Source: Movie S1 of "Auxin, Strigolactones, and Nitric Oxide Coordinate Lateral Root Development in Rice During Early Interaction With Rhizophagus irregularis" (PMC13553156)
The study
The authors expose rice seedlings (Oryza sativa, cv. Nipponbare) to live or autoclaved fungal spores for 7 days, before symbiosis is established, and examine root architecture, auxin, strigolactones, nitric oxide (NO) and gene expression.

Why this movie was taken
It is part of the work on where NO is found in large lateral roots, a rice lateral root type that grows from adventitious roots. It shows the elongation region of one such root from a seedling given 100 live (non-autoclaved) spores. Green is DAF-FM DA, a fluorescent NO probe (10 µM, 30 min). Confocal time-lapse, 40x water-immersion objective, single panel, after an opening title card. Scale bar 10 µm. The frame interval and total duration are not stated; the printed "X540" is probably the playback speed-up, but this is not explained. The yellow arrows and ellipse are drawn by the authors; the caption does not say what they mark.

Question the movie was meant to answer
Where is the NO probe signal within the cells and tissue layers of this root, and does it change over time?

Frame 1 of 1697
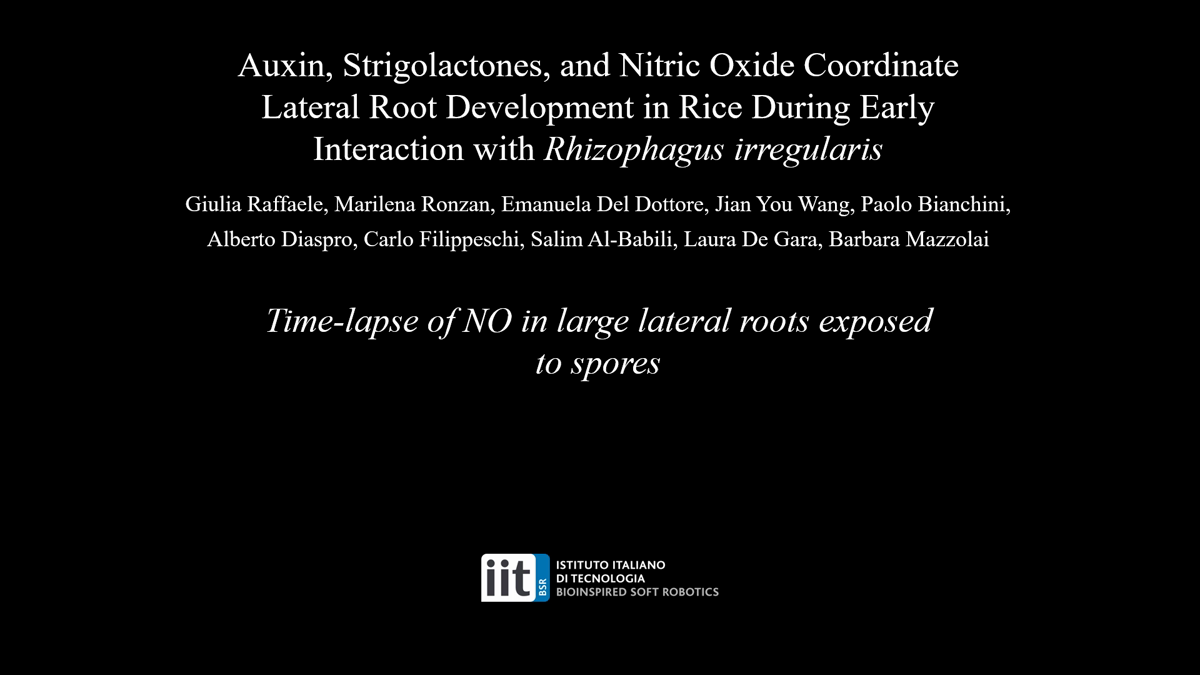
The living system here is a large lateral root of rice, in the zone where cells leaving the meristem stop dividing and lengthen. There, growing vacuoles press the cytoplasm into a thin layer and turgor stretches the loosened walls, in concentric files from epidermis through cortex to endodermis and stele. In other work, auxin sets much of this growth and NO often acts downstream of it, in root branching as well as in early responses to microbes. Rice roots also exude strigolactones that stimulate arbuscular mycorrhizal fungi, whose diffusible chitin-based signals are perceived by root cells before any colonisation. This seedling has spent 7 days with live spores, so the root may already be responding to such signals.

DAF-FM DA enters living cells, where esterases trap it, and it becomes fluorescent after reacting with oxidised products of NO. Because that reaction is essentially irreversible, brightness will report accumulated product and dye distribution rather than instantaneous NO, and moving signal could be carried by streaming cytoplasm or organelles. A single treated root also cannot show that spores caused the pattern.

Only the title card is visible so far, so the root's state and its NO signal cannot yet be judged.

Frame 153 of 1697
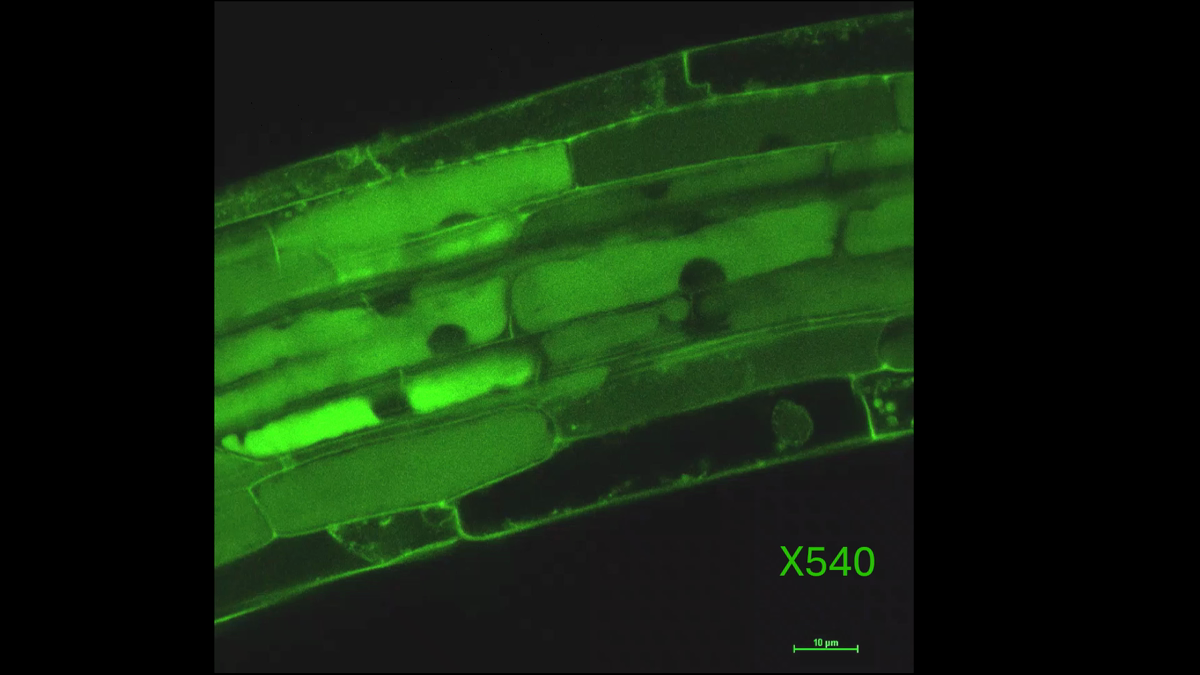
The elongating cells have already partitioned the NO probe differently by layer. In the inner files, probably cortex and deeper, smooth signal fills the large compartment of each cell and leaves out a thin rim and rounded bodies about 6-7 µm across, most likely nuclei. This places much of the signal in the central vacuole, the compartment driving elongation. The outermost cells, probably epidermis, show the reverse: dark vacuoles, with signal in the thin peripheral layer, small bodies and a speckled, probable nucleus.

Adjacent cells also differ sharply. In a narrow inner file, the two brightest compartments lie end to end on either side of a dark body about 6 µm across, the size of the nuclei nearby. A short wall stub reaches the edge of this body but is not seen to cross it, so these could be two cells or two vacuolar lobes of one cell around its nucleus. Cells may differ in NO history, but also in dye loading, vacuolar pH, phenolics or transport across the tonoplast; in other plant cells, anion transporters pump esterase-trapped fluorescein dyes into the vacuole, and anthocyanin there can quench them [PMC6963288]. Vacuolar signal therefore need not mean NO is made there, and one tissue view cannot yet show change.

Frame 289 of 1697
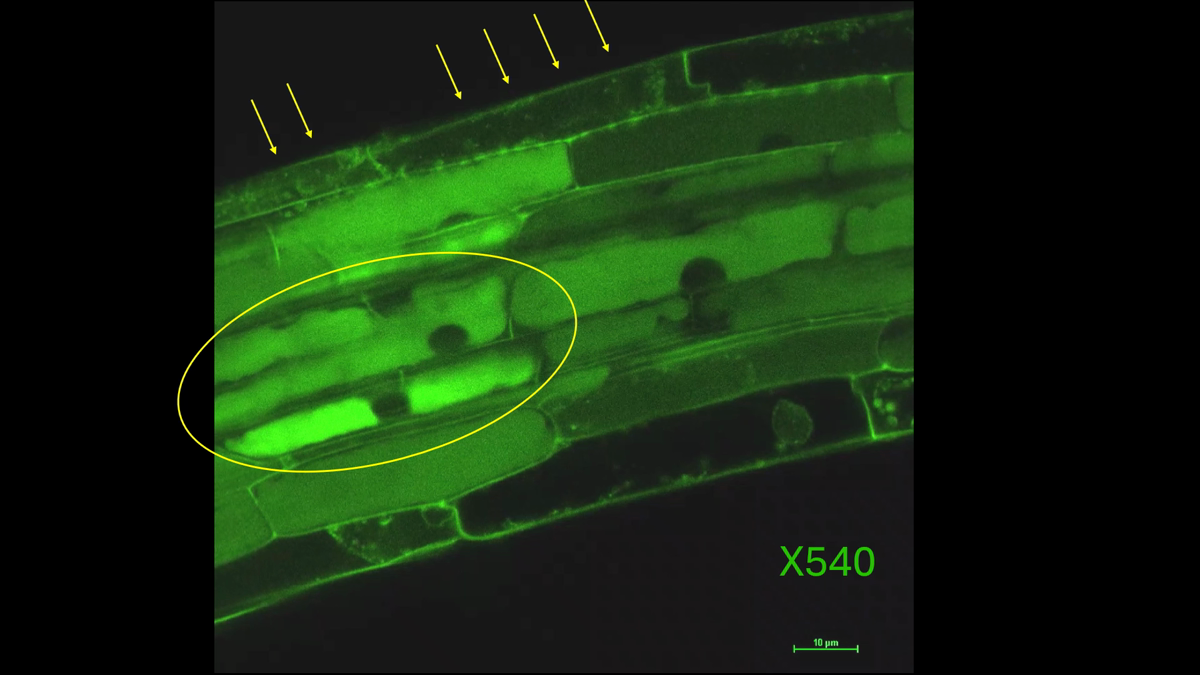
The inner cells are reshaping their vacuoles while holding their probe signal almost constant. At one end of the brightest pair, a small rounded vacuolar lobe joins the main compartment early in the interval, and the dark notch between them closes. In the file above, the vacuole edge becomes more lobed and dark bands, probably cytoplasm, stand out between lobes. The nuclei and end walls stay in place, so the cells are not visibly lengthening. Streaming cytoplasm and actin-driven movement of the tonoplast are likely causes, although a slight focus shift could add to the changed outlines.

The bright pair neither spreads into its neighbours nor equalises with them, which fits retained dye product more than a passing wave of NO. In the probable epidermis, the signal stays in peripheral specks that shift slightly, as organelles carried by streaming would. The authors' arrows point to this layer and their ellipse encloses the bright inner vacuoles, perhaps to contrast these two distributions.

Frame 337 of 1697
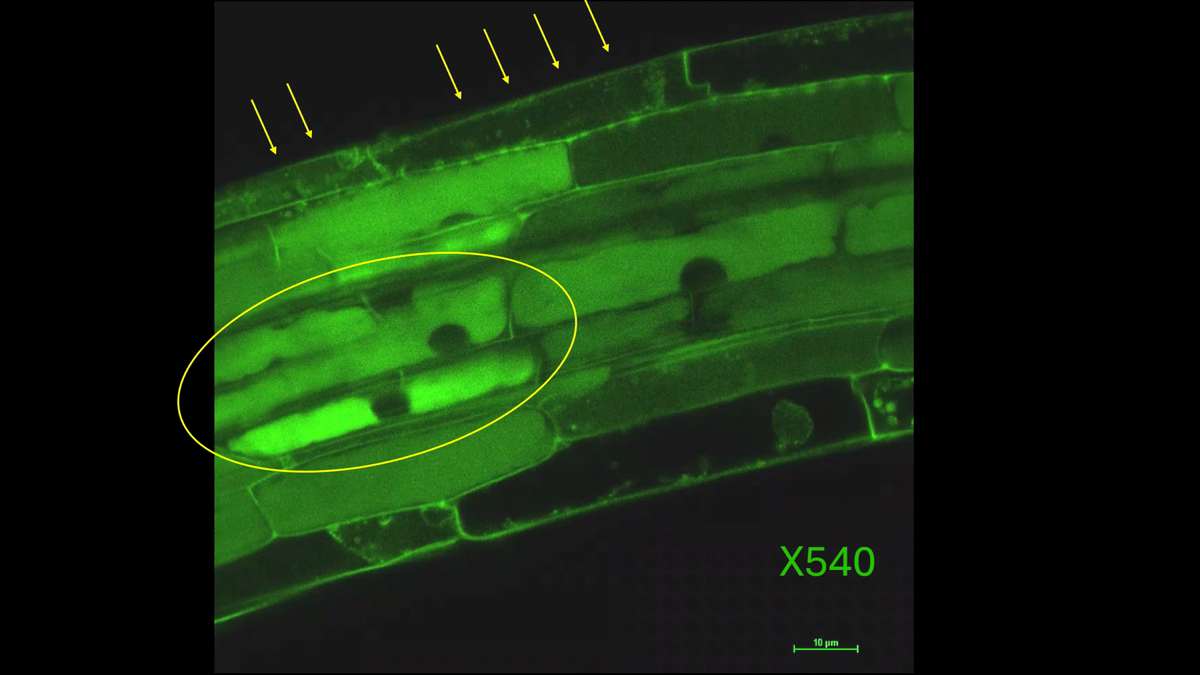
The inner cells keep remodelling their cytoplasm around stable pools of probe. The dark cytoplasm beside the prominent nucleus probably belongs to the next, dimmer file, where a thin wall line separates two vacuoles of different brightness and cytoplasm lines both sides of this end wall. There, a small rounded vacuolar lobe next to the wall loses its separate outline as the wedge of cytoplasm beside it shrinks. Near the far end of the file with the prominent nucleus, the tonoplast edge beyond a dark gap becomes more notched. The nuclei hardly move, so streaming and actin-driven reshaping probably explain this, although the vacuoles could also be shifting through the optical plane.

The brightest compartments stay bright, and their contrast with neighbouring files persists, so there is still no sign of a spreading NO signal. The body between them is about the size of the nuclei nearby and looks increasingly rounded, with no wall visible across it, so the two compartments are more likely lobes of one cell on either side of its nucleus.

The probable epidermis keeps its speckled peripheral signal, with only slight organelle-like shifts.

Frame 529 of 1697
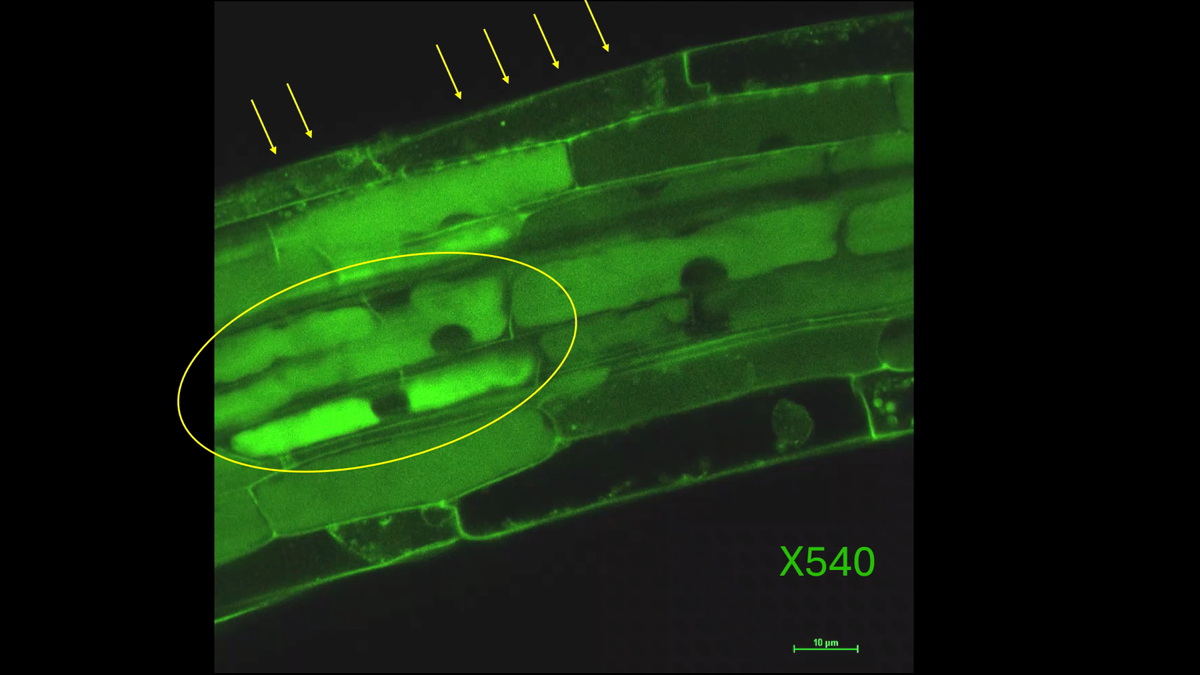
The inner cells go on reshaping their vacuoles without visibly redistributing the probe. On both sides of a dark gap in the large-celled file, the scalloped tonoplast edges become smoother and rounder, so the scalloping I noted earlier was temporary. In the dimmer file next to the prominent nucleus, a small vacuolar lobe again becomes distinct beside the cytoplasm at the end wall. The walls stay put, but the probable nucleus in the file beside the brightest cell creeps about 0.3 µm towards its end wall. Local cytoplasmic streaming and tonoplast remodelling would do all this without cell elongation.

The brightest compartments keep their contrast with neighbouring files, again favouring retained product over a travelling NO wave. The dark body between them still looks nuclear, supporting the one-cell reading without proving it.

In the probable epidermis beneath the arrows, a bright speck appears late in the interval and shifts to and fro by about 1 µm between images, fading once and returning, without net travel. It is probably an organelle or vesicle jostled in and out of the optical plane; if these images are minutes apart, it may not even be the same body each time. Vesicle-like bodies in an epidermal cell on the opposite flank also rearrange.

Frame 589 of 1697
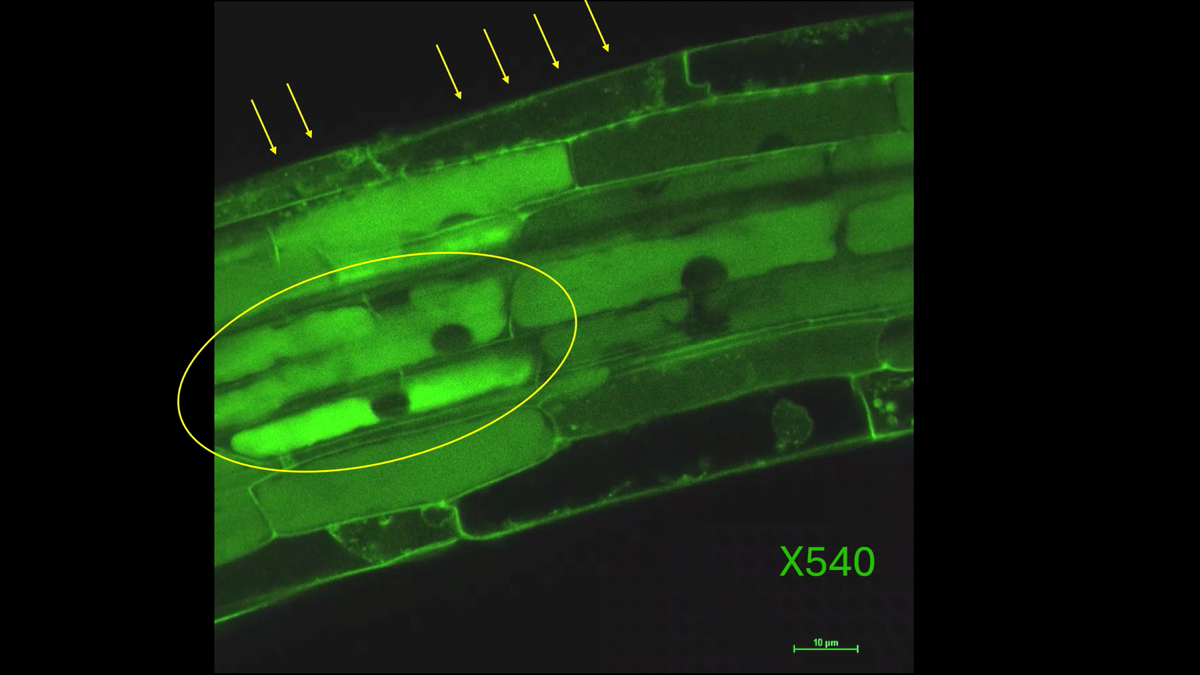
The inner cells stay in a near-steady state: their cytoplasm rearranges locally while each vacuole keeps roughly its own level of probe. The clearest change is in the dimmer file next to the prominent nucleus, where the dark cytoplasm along the end wall goes from a ragged strand to a broader, lobed mass. Streaming could pile up cytoplasm there as the tonoplast yields, though material moving through the optical plane would look similar. Nuclei and end walls hold their positions within about 0.1 µm, so elongation is still not detectable.

The brightest compartments neither drain into their neighbours nor gain obvious signal. The dark body between them now has a rounder outline, with both vacuolar lobes curving around it, which again favours a nucleus within one cell.

In the probable epidermis, the bright speck beneath the arrows is gone early in the interval. An organelle or vesicle leaving the optical plane explains this better than falling NO, because the probe's product does not readily revert.

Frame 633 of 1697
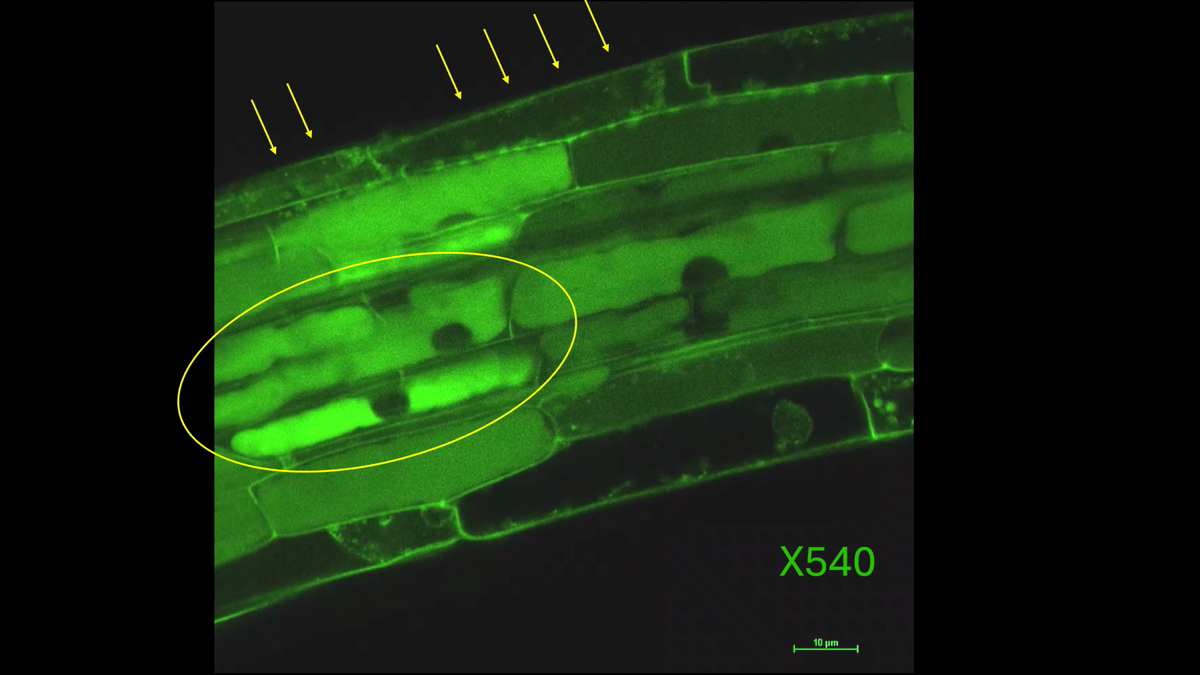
The inner cells have entered another round of tonoplast remodelling. In the file beside the brightest compartments, vacuole margins that were fairly smooth become gradually more scalloped, and the dark, probably cytoplasmic bands between lobes grow more distinct. The large cell with the prominent nucleus also develops a wavier vacuole edge. Scalloping therefore comes and goes, as expected if streaming and actin-linked cytoplasm repeatedly indent a flexible tonoplast; a small focus shift could contribute. End walls stay in place and nuclei shift by no more than about 0.2 µm, so cell elongation remains undetectable.

In the brightest file, the lobe nearer the end wall becomes uneven at its far end, as its bright rim breaks up, but it loses no signal overall, and the lobe across the probable nucleus stays bright. Cytoplasm pressing in, or a vacuole margin shifting in the optical plane, would do this. The narrow bright compartment nearer the surface brightens by a few per cent more than other vacuoles; it does not border the brightest cell, so direct transfer from that cell is unlikely. The probable epidermis keeps its peripheral speckles without a clear change.

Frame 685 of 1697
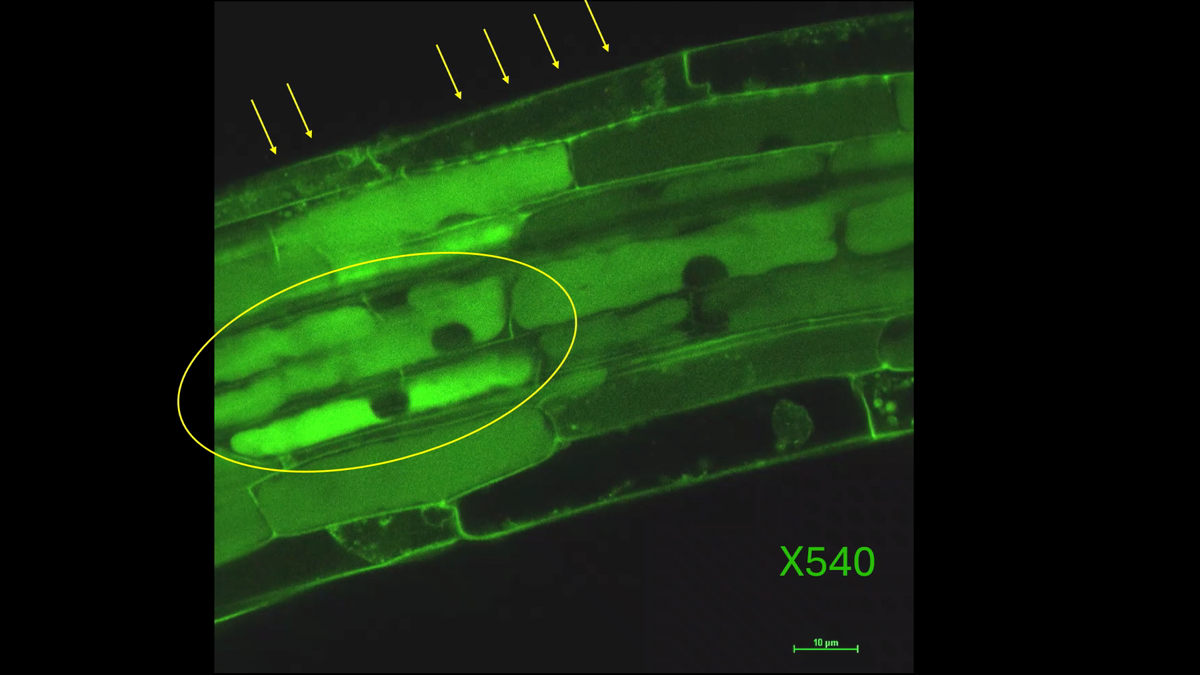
The inner cells remain close to steady state, with small movements of cytoplasm around vacuoles that each hold their own level of probe. In the dimmer file next to the prominent nucleus, the dark cytoplasm along the end wall changes outline slightly, while a dark line of cytoplasm along the boundary between the two files becomes a little stronger close to the nucleus. The wavy vacuole edge in the nucleated cell persists with only minor reshaping. Gentle streaming against a flexible tonoplast would be enough to explain this, and the fixed end walls still give no sign of elongation.

In the brightest file, both vacuolar lobes stay bright around the probable nucleus. The lobe that had become uneven at its far end does not lose signal there, which gives no support to progressive NO loss and fits a local change in how the vacuole margin lies in the optical plane. Neighbouring cells keep their different levels.

In the probable epidermis, signal stays in peripheral specks and vesicle-like bodies that shift only slightly, so the contrast between layers is unchanged.

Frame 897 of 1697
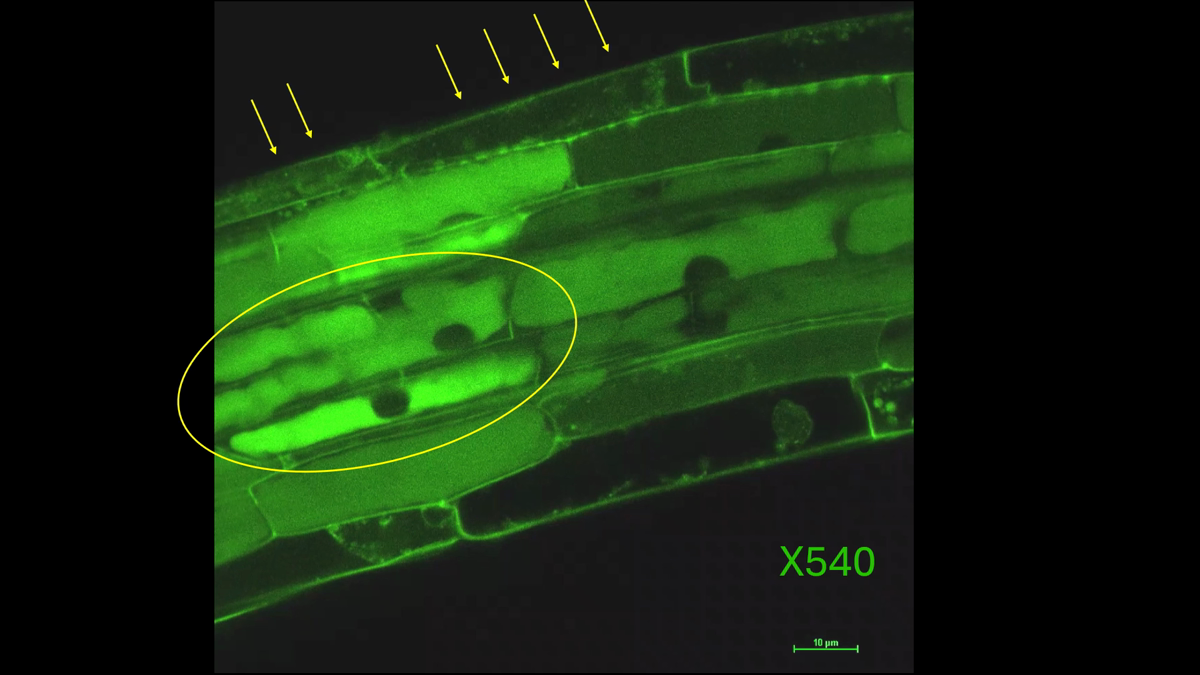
The inner cells continue to reshape their tonoplasts around stable probe pools. In the brightest file, the far end of the lobe near the end wall is first pinched into a small bright knob, then rejoins the rest and looks fuller and more even towards the end. Its signal rises only about 4% beyond that of the lobe's base. New NO could in principle add signal there, but a tonoplast fold or a little cytoplasm withdrawing is simpler, since the change is confined to one end of one lobe.

In the file alongside, cytoplasm moves more clearly. A dark wedge gathers in the corner between the probable nucleus and the end wall, the nucleus itself creeps about 0.2-0.3 µm towards that wall, and a dark pocket further back in the cell shrinks. Next to the prominent nucleus, the dark line of cytoplasm along the boundary between files stands out more strongly. Streaming would redistribute cytoplasm in this way, although slight focus drift could contribute.

End walls hold position, and differences between files persist. The probable epidermis keeps its peripheral specks and dark vacuoles, giving no sign that signal passes between layers.

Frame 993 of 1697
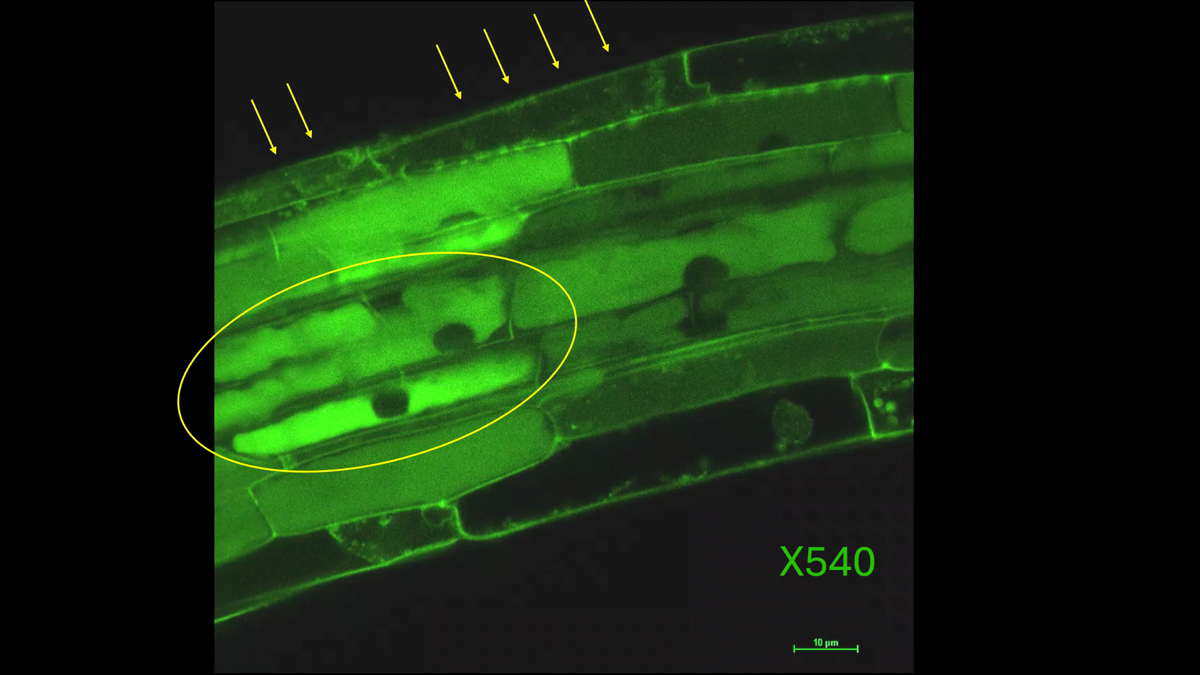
The brightest cell keeps its probe inside a vacuole whose shape goes on shifting. The lobe that had just looked fuller becomes mottled and then tapers at its far end, while losing only about 4% of its signal there relative to its base; the lobe on the other side of the probable nucleus stays uniformly bright. Cytoplasm sliding over that end of the vacuole, or the tonoplast moving through the optical plane, would explain so small and local a change. The narrow bright compartment nearer the surface gains about 6%, but it does not border the brightest cell, so a direct transfer is unlikely.

In the adjacent file, faint dark patches develop in the upper part of the nucleated cell's vacuole, probably thin cytoplasm crossing the plane. Near the prominent nucleus, the dark line of cytoplasm along the boundary between files becomes less distinct, as expected of cytoplasm continually redistributed by streaming. Further along that file, the upper part of the dark gap between two vacuoles widens to about 4 µm as the vacuole beyond it becomes rounder.

End walls stay put, and the probable epidermis retains its peripheral specks, so the layer pattern is unchanged.

